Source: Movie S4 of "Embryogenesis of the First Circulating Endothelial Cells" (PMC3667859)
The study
The authors make time-lapse recordings of live Japanese quail embryos cultured outside the egg, using transgenic reporters, electroporated fluorescent plasmids and transplants, to ask where endothelial cells in the early bloodstream come from and how they behave.

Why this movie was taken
It is one of the targeted electroporation experiments. At stage HH4-minus, a plasmid encoding H2B-GFP (a nuclear label) was electroporated into the anterior primitive streak epiblast, aiming to mark future mesoderm of the embryo proper and not extra-embryonic tissue. The label is not specific to any cell type. Left panel: transmitted light (labelled BF; the caption also calls it DIC). Right panel: H2B-GFP fluorescence, shown in grey; bright dots are labelled nuclei. The embryo is seen from the ventral side, so its right is on the left. Images combine several focal planes and overlapping tiles. The printed clock runs from 0.00 to 22.62 h, over 225 frames (about 6 min apart). GFP is detectable from about stage HH5. Scale bar 200 µm.

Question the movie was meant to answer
Where do the labelled cells and their descendants go as the embryo develops, and do any of them appear in the bloodstream?

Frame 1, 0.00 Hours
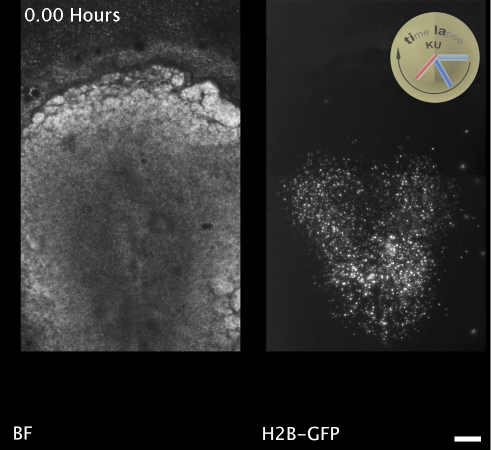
The system is a gastrulating quail embryo, where epiblast cells enter the primitive streak, undergo epithelial-to-mesenchymal transition and spread between epiblast and endoderm as mesoderm. Fate-mapping in other avian embryos shows that cells leaving the anterior streak at about this stage contribute to heart, head and more posterior embryonic mesoderm, while extra-embryonic mesoderm, the source of the yolk-sac blood islands, comes mainly from more posterior streak. H2B-GFP stays on chromatin and passes to daughters, diluting with division once plasmid expression wanes, so it reports ancestry and position, not cell type. The experiment asks whether this embryonic population stays in the body or also supplies cells to the bloodstream.

At clock zero, gastrulation is under way, probably near HH5, since GFP is already detectable. The thin area pellucida meets the yolk-rich cells of the area opaca at its anterior border, and a faint axial streak marks the midline; no somites, heart or vessels are visible. The labelled nuclei form two wings diverging anterolaterally from a dense midline region, leaving a sparse gap between them. This suggests many have already ingressed and are migrating outward, although some may still be epiblast, which a flattened view cannot separate. Nearly all lie inside the area pellucida, apart from a few scattered outliers, so the targeting looks largely embryonic.

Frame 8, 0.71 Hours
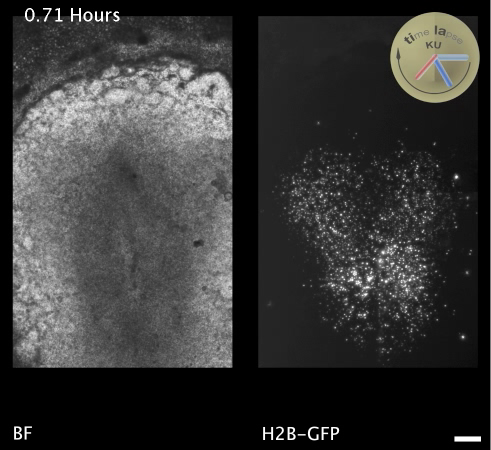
The labelled population is beginning to lengthen along the embryo's axis and to sort into left and right halves, as expected of mesoderm moving away from the streak on either side. Its anterior wings hold nearly the same position, while its sparse posterior end now lies farther back. In the rear half, a narrow, label-poor midline has become clearer between two dense groups of nuclei. Early regression of the node and streak, together with convergence and extension of the tissue, probably drives this. Bulk tissue movement may carry many nuclei, so displacement alone does not show how much is active migration.

In transmitted light, the axial structure is more distinct, with a dark line along the midline and a denser patch farther anterior. These could be the primitive groove and the forming head process, but sharper focus could also contribute.

No somites, heart or vessels are visible, and the labelled cells still lie largely within the area pellucida, with no obvious mass movement into the area opaca.

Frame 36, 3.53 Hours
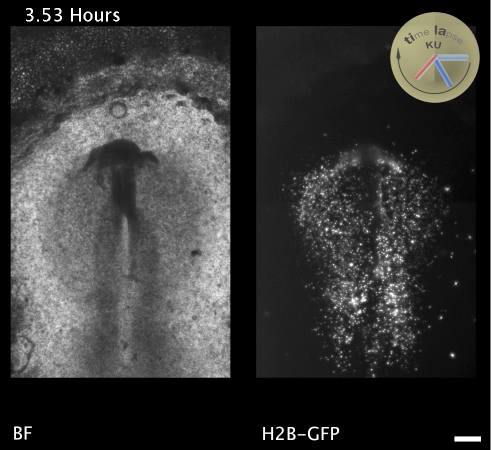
The embryo has moved from gastrulation into head formation: the anterior tissue layers buckle into a head fold while the neural plate rolls up. Paired neural folds darken first, then a crescent sharpens in front of them. By 3.53 h the folds lie together in the prospective head, leaving an open groove behind; apposition is visible, fusion is not. In other avian embryos, apical constriction, midline hinging and medial push from surface ectoderm drive this bending. The dense anterior patch I tentatively called head process was more likely the start of this folding.

The labelled wings now join in an arch around the head fold, where folding stacks nuclei and blurs the signal. Their flanks overlap regions that typically supply heart and head mesoderm, but a file beside the midline on the embryo's left may be neural ectoderm. Farther back, two bands extend posteriorly, consistent with continuing axial elongation. Most label stays embryonic. The bright outliers on the embryo's left are drawn roughly 100–160 µm inward and backward relative to the head, and a speck of debris also shifts backward, so the surrounding sheet is probably moving as a whole. No bloodstream exists yet to enter.

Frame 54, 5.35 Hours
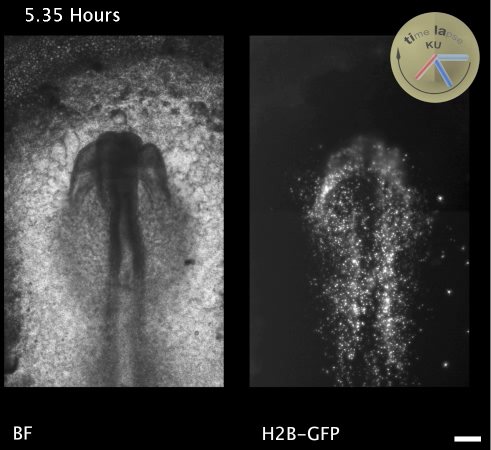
The embryo is lifting its head off the blastoderm and drawing lateral tissue toward the midline, the movements that in other avian embryos form the foregut and bring the heart fields together. The head tip advances about 60 µm while the extra-embryonic border draws closer, and the side limbs of the head fold lengthen backward. From about 4 h a fine curved edge crosses behind the head and moves back; the fold's rear margin recedes roughly 130 µm over the interval. This is probably the first rim of the foregut pocket. The neural folds thicken several hundred micrometres farther posteriorly and their groove narrows but stays open, so fusion is not shown.

The labelled arch narrows and bends with this folding. Nuclei concentrate gradually along its limb on the embryo's right, probably precardiac mesoderm or adjacent endoderm gathering at the foregut margin; stacking in the fold could also raise the density. Farther back, label tightens into two bands beside the midline, probably largely paraxial mesoderm, consistent with continuing convergence and extension.

Tissue ahead of and beside the head turns bubbly, perhaps as its layers separate, but carries little label. The far lateral outliers remain apart, and no circulation is visible.

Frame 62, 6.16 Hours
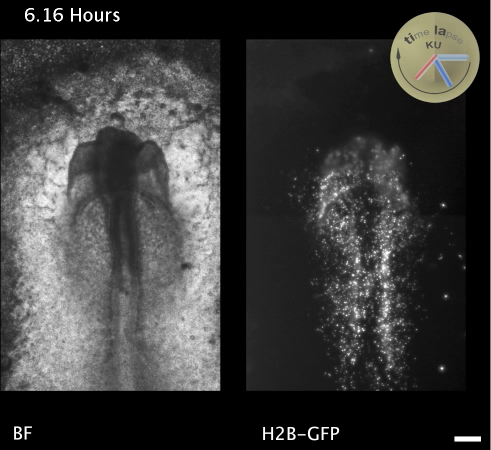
The embryo is deepening its foregut pocket. On each side of the neural folds, the curved edge behind the head sharpens into an arch and recedes by roughly another 100 µm; it is probably the anterior intestinal portal, where ventral tissue folds inward and draws the paired heart fields together in other avian embryos. On the embryo's right, a file of labelled nuclei follows this edge, strengthening the earlier foregut-margin reading. Some are probably precardiac mesoderm, but endoderm lies in the same fold and H2B-GFP cannot distinguish them. The compact bright cluster there becomes a thinner curved file, consistent with tissue reshaping, though changing focal depth could contribute.

The neural folds move closer and run more nearly parallel; their groove narrows without resolvable fusion. The head tip gains only some tens of micrometres. Behind it, the two labelled bands persist beside the midline. A fine transverse cleft is just detectable there on the embryo's right by about 6.1 h, perhaps the first somite boundary. The far lateral outliers shift only slightly. No heart tube or circulation is visible, so entry into the bloodstream remains untested.

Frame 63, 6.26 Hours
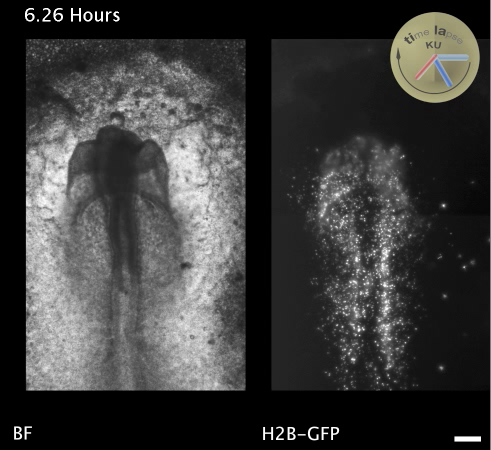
The embryo shows no resolvable new shape change over these six minutes, which fits folding and axial elongation that have become visible only over tens of minutes or longer. The head fold, neural groove and foregut rim keep their form. The labelled file along the rim on the embryo's right persists with only small differences in brightness and focus, so its nuclei remain consistent with precardiac mesoderm or endoderm held within one folding tissue.

The recorded area now extends farther out on the embryo's left, so the additional labelled nuclei there are newly included, not newly arrived. Darker tissue in that strip is probably the edge of the yolk-rich area opaca, and a few sparse outliers lie close to it. The label is therefore mainly, but perhaps not exclusively, embryonic, and these outliers will matter when tracing the origin of any labelled blood-borne cell. No vessels or flow are visible yet.

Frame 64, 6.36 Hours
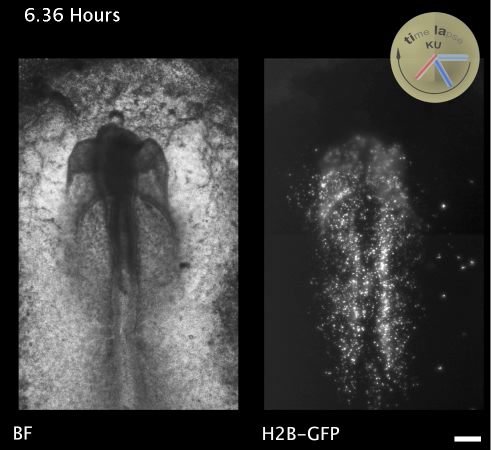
The embryo again shows no resolvable shape change in six minutes: the head fold, foregut rim and neural folds keep their form, and the neural groove stays open posteriorly. The labelled file along the foregut rim on the embryo's right persists, with brightness differences too small to separate from focus, so no directed cell movement can be claimed.

The recorded area now reaches roughly 140 µm farther posteriorly, revealing more of the axis. There the labelled bands thin into sparser nuclei, some close to the midline. These newly included nuclei may belong to the caudal neural plate or mesoderm near the regressing node and streak, but H2B-GFP cannot distinguish them. Their position shows that the label extends along the posterior axis, not that cells have just migrated there. Likewise, an outlier lost at the lateral border was cropped out.

The remaining lateral outliers hold their positions, and no vessels or circulation are visible.

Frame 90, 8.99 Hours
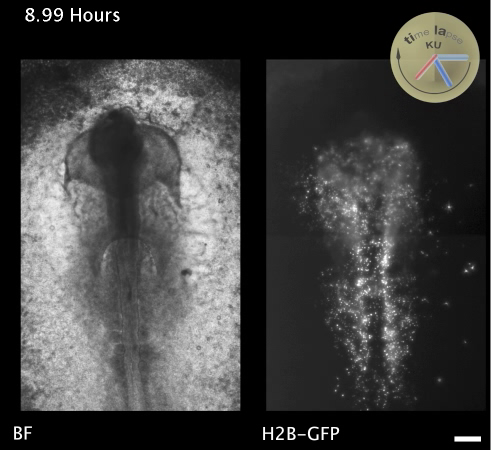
The embryo is lengthening its foregut pocket and drawing the future heart region together. The rim of the anterior intestinal portal moves back steadily by roughly 300 µm, while its arch narrows by nearly half. In other avian embryos, this folding brings paired heart fields toward fusion beneath the foregut; no beating tube is recognisable here.

The labelled file on the embryo's right loses its sharp outline by about 7.3 h. Label then lies in a broader patch ahead of the receding rim, some of it closer to the midline. This suggests its cells were incorporated into the foregut wall or overlying heart mesoderm while the rim recruited more posterior tissue, though folding also blurs nuclei.

The neural folds draw together over a longer stretch, and the anterior groove is no longer resolved; fusion remains uncertain. Fine transverse clefts become clearer beside the axis, probably the first somite boundaries, within the labelled bands. Most lateral outliers shift little, and no circulation is visible.

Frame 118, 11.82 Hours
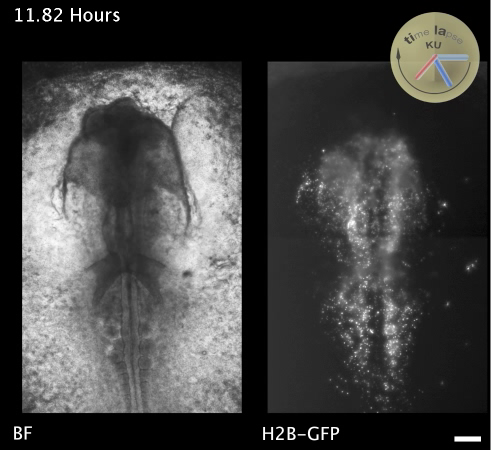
The embryo is extending its foregut and beginning to shape its brain. The anterior intestinal portal recedes another 200–250 µm, mostly before about 10.9 h, and its rounded arch sharpens into an inverted V flanked by dense wings. These wings are probably splanchnic mesoderm and endoderm converging as the heart-forming region; neither a definite heart tube nor beating can be resolved. Meanwhile the forebrain broadens gradually, most clearly from about 10.4 h, probably as the optic vesicles begin to bulge outward. Farther back, paired blocks become distinct beside the neural tissue, strengthening the somite reading.

As the portal passes, labelled nuclei there become sparser and hazier, consistent with tissue folding and stacking. A bright cluster just ahead of it shifts roughly 100 µm posteriorly, probably carried with foregut or heart tissue. On the embryo's right, labelled nuclei gather into a curved file along the lateral limb of the head fold, perhaps in its ectoderm or mesoderm. Several lateral outliers dim, through dilution or focus, while others barely move. No circulation is visible.

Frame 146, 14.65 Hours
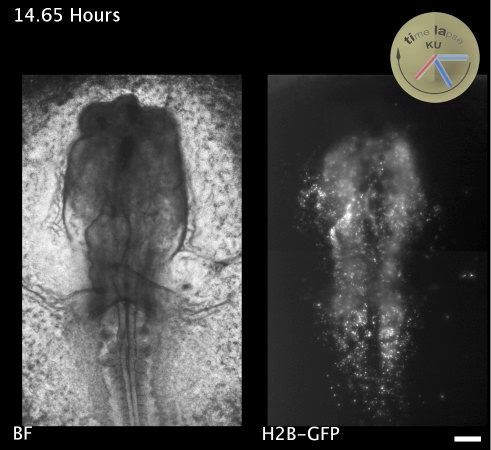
The embryo now has a recognisable heart tube, which is starting to loop. Between the head and the anterior intestinal portal, a walled tube widens from about 12.3 h. By 13.2 h it bows toward the embryo's right, the usual direction of early avian looping, probably through asymmetric growth and cell rearrangement. These intervals cannot show beating.

The bright labelled cluster, previously assigned to foregut or heart, stretches into an oblique streak along the tube's right anterior edge. This favours a heart-wall contribution, probably myocardium, although neighbouring layers overlap and H2B-GFP does not identify endocardium.

The head-to-portal distance grows by roughly 250 µm as the foregut lengthens. Dark strands sharpen from about 13.2 h, reaching outward from the portal on both sides; these could be forming vitelline veins or tissue folds. Beside the portal on the left, a pale round patch appears where the tissue is thinning or folding. The forebrain lobes broaden, consistent with optic vesicles, and more somite clefts appear posteriorly. Most label remains embryonic. The far lateral nuclei drift less than about 100 µm, mainly backward, probably carried with the surrounding sheet, and no labelled cell can be seen circulating.

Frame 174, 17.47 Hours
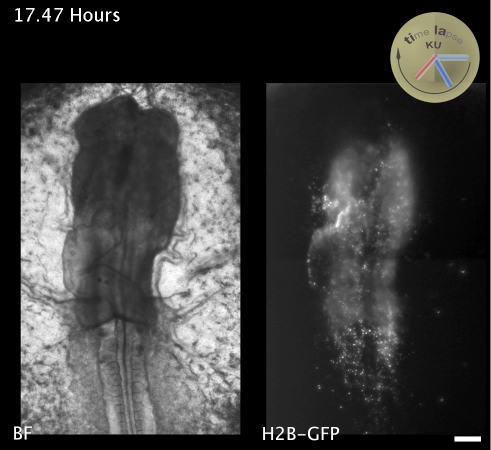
The heart tube is looping, its right side is ballooning outward, and it has probably begun to beat. Its outer curve moves roughly 150 µm toward the embryo's right, most plainly after about 16 h, until it projects beyond the body margin. In other avian embryos, asymmetric growth and myocardial rearrangement bend the tube this way. From about 17 h, the outline breaks abruptly in some frames and is smooth in others, as if the wall moved while each image was being assembled. Contraction is the simplest explanation; chick hearts start beating shortly after looping begins (PMC7151090). Six-minute sampling cannot give a rhythm.

Labelled nuclei now trace that outer curve in a thin file, continuous with the bright streak at the tube's anterior end. Their peripheral position strengthens the myocardial reading over endocardium, though pericardial lining remains possible.

Lateral body folding narrows the head by about 100 µm and draws the labelled cluster beside it inward, while the portal recedes more slowly than before. The pale patch beside the heart on the left clears and gains a sharp double wall, probably a coelomic or body-fold recess, though a tear is possible. Lateral tissue becomes more net-like posteriorly, perhaps vascular plexus, and the strands entering beside the portal persist, favouring veins. Somite clefts sharpen. Sparse lateral nuclei shift only modestly; none shows evident bloodstream transport.

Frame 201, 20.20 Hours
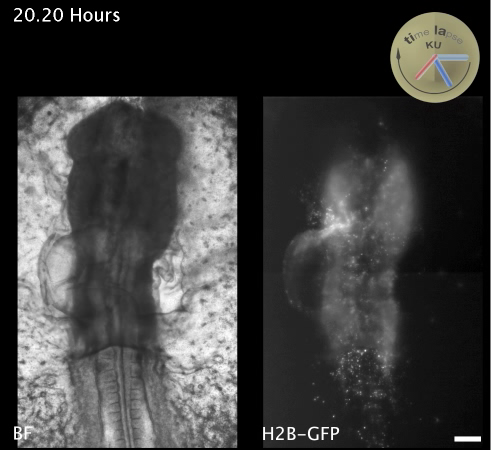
The heart loop is ballooning farther out of the embryo's right side while its wall keeps shifting between images, which supports beating. The labelled outer curve moves by about another 180 µm, and a clear space now separates a thin outer contour from the body. In transmitted light the outline alternates between smooth, stepped and doubled forms from one frame to the next, far more than the neighbouring head changes. A second contour recurs inside the first; it could be endocardium separated from myocardium by cardiac jelly, as in other avian hearts, or myocardium inside pericardium, but motion between focal planes could also double the edge.

Labelled nuclei follow the outermost contour, and the bright streak swings from oblique to nearly transverse, merging with the loop's anterior limb. This fits labelled tissue being drawn along as the arterial end bends. It still favours an outer layer, though pericardium is now a more serious alternative to myocardium.

The head-to-portal distance grows by roughly 170 µm, consistent with continued foregut lengthening, and the forebrain lobes become better defined. Folded membrane crowds the clear recess on the left. Far lateral nuclei dim and drift roughly 80–130 µm, mainly backward. No circulating labelled cell is evident, although six-minute sampling could miss one in flow.

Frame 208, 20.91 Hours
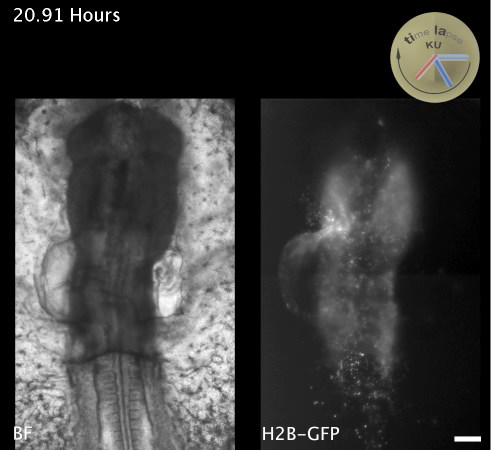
The heart continues the motion seen earlier: the outline of the right-hand loop alternates between a doubled and a nearly single wall from one frame to the next. In several frames the contour steps abruptly partway down, as if the wall moved while the image was being assembled. Contraction remains the simplest explanation, though six-minute sampling cannot give a rhythm and changing focus could contribute.

Lasting growth is slight: the labelled outer curve advances only about 40 µm, while the portal recedes by about 50 µm as the foregut lengthens.

Label still follows the loop's outer margin and gathers at its anterior limb, where the bright streak looks more compact, through bending or focus. This leaves myocardium and pericardium both possible. The posterior axial nuclei persist, the faint far lateral ones fade further, and no labelled cell is visibly carried by blood. Beating would make flow possible but does not demonstrate it.

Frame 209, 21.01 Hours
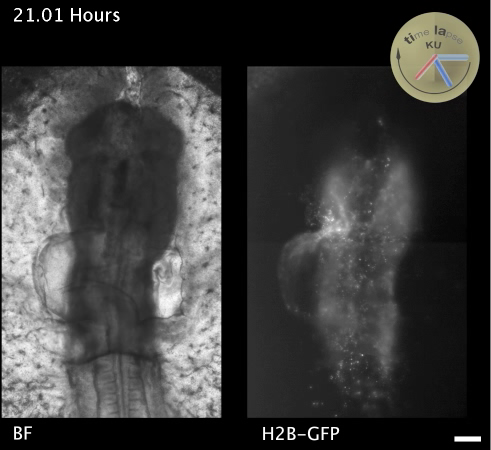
The heart wall has probably been caught at a different phase of its beat. In transmitted light the right-hand loop's outer contour lies roughly 50 µm farther out than six minutes ago and its doubled edge is clearer, while a curved edge stands out where the loop crosses beneath the trunk. The labelled outline in the fluorescence image barely moves, so this is better explained by contraction and relaxation between separately captured images than by growth; focus could contribute. The head and portal hold their positions.

The recorded area has shifted toward the head and the embryo's right. It now includes tissue ahead of the forebrain and the darker, probably yolk-rich area opaca beyond, where no distinct labelled nuclei are visible. This agrees with largely embryonic labelling, although dim cells could be missed. The most posterior axial nuclei were cropped out, not lost or carried away, and no labelled cell is visibly moving in blood.

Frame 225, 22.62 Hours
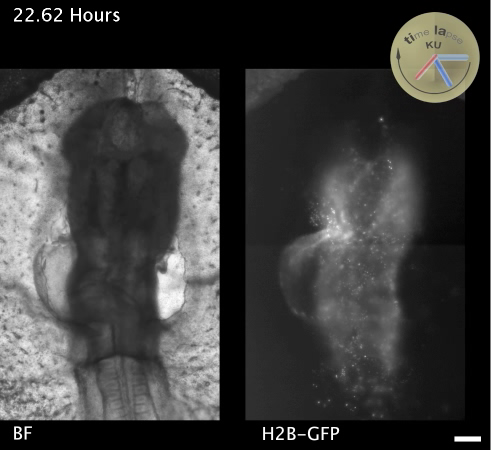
The embryo probably now has working circulation, and a labelled cell appears to have been caught in it twice. The authors circle a short H2B-GFP streak beside the forebrain at the head's right margin at 21.41 h, and another about 200 µm farther back, just outside that margin, at 21.51 h. I find no matching signal at either place at 21.31 or 21.61 h. The streaks are drawn out roughly along the line joining them, as expected of an object moving during exposure. If they are one cell, it travelled on average about 0.6 µm per second, much faster than crawling, so transport by flow fits better. Two different cells or loose debris remain possible, and the label cannot say whether a blood cell or a detached endothelial cell was carried.

The loop's contours keep changing without lasting enlargement, consistent with beating, while label stays along its outer margin. Bands lateral to the heart darken, clearest from about 22 h on the left. These are perhaps vitelline vessels filling or tissue folds. The forebrain lobes widen by roughly 70 µm in total, as expected of growing optic vesicles, and the head-to-portal distance increases slightly.

Most labelled descendants remain in the embryo proper. A rare embryonic contribution to the bloodstream is therefore plausible, though the early lateral outliers leave an extra-embryonic source possible.

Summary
Epiblast cells of the quail embryo become mesoderm at the primitive streak, and tissue folding then builds a body around them. At 0.00 h, labelled nuclei form two wings within the area pellucida. By 3.53 h the head fold has risen and the neural folds approach each other, while labelled tissue lengthens into bands beside the axis. The foregut rim is faint from about 4 h and distinct by 6.16 h; head-to-portal distance then grows from roughly 1 mm at 8.99 h to 2 mm at 22.62 h. In other avian embryos this folding brings paired heart fields together. Probable somite clefts emerge from about 6.1–6.7 h and are clearer by 9 h. A heart tube is recognisable after 12.3 h, bends toward the embryo's right by 13.2 h and balloons outward until about 21 h. Its broken, shifting outline from about 17 h suggests beating. Label spreads through head, axial tissue and the outer heart region while nuclei dim, probably through H2B-GFP dilution, tissue depth or both.

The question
The movie answers partly. Most labelled descendants stay in the embryo proper: head, tissue beside the axis, foregut region and the heart's outer layers (compare 0.00, 8.99, 20.20 and 22.62 h). Myocardium is likely in the heart, but pericardium is not excluded. For the bloodstream, the evidence is two short streaks circled by the authors, beside the forebrain at 21.41 h and about 200 µm farther back along the head's right side at 21.51 h, both absent at 21.31 and 21.61 h. They fit a labelled cell carried by flow, so embryonic mesoderm may supply rare circulating cells. A second embryo labelled in the same way (Movie S5) has several similar marked streaks beside its head at 22.6 h, making an isolated artefact less likely. Two sightings cannot prove that one cell moved, identify it as endothelial or trace its origin, especially with early lateral outliers.

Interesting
First, the brightest heart label becomes a streak at the loop's right anterior limb, without an equal counterpart on the left (14.65–22.62 h). The right heart field may contribute preferentially there, but uneven electroporation is equally plausible. I am moderately sure of the pattern, unsure of its cause; different-coloured left and right electroporations with myocardial and pericardial staining would test it.

Second, bright lateral outliers on the embryo's left move about 300 µm inward and backward relative to the head in the first 5.35 h, as does a speck of debris, and then drift more slowly. Perhaps the whole sheet is drawn toward the forming body, carrying cells that need not crawl. I am fairly sure of the displacement, less sure of its cause; co-tracking labelled extracellular matrix, then sectioning, would help.

Third, nuclei follow the foregut rim at 6.16 h, but later lie ahead of it as the portal recedes (8.99 h). The rim may be a moving fold that recruits successive cells. I am moderately confident; photoconverting rim cells and marking endoderm and mesoderm separately would distinguish recruitment from cell migration.

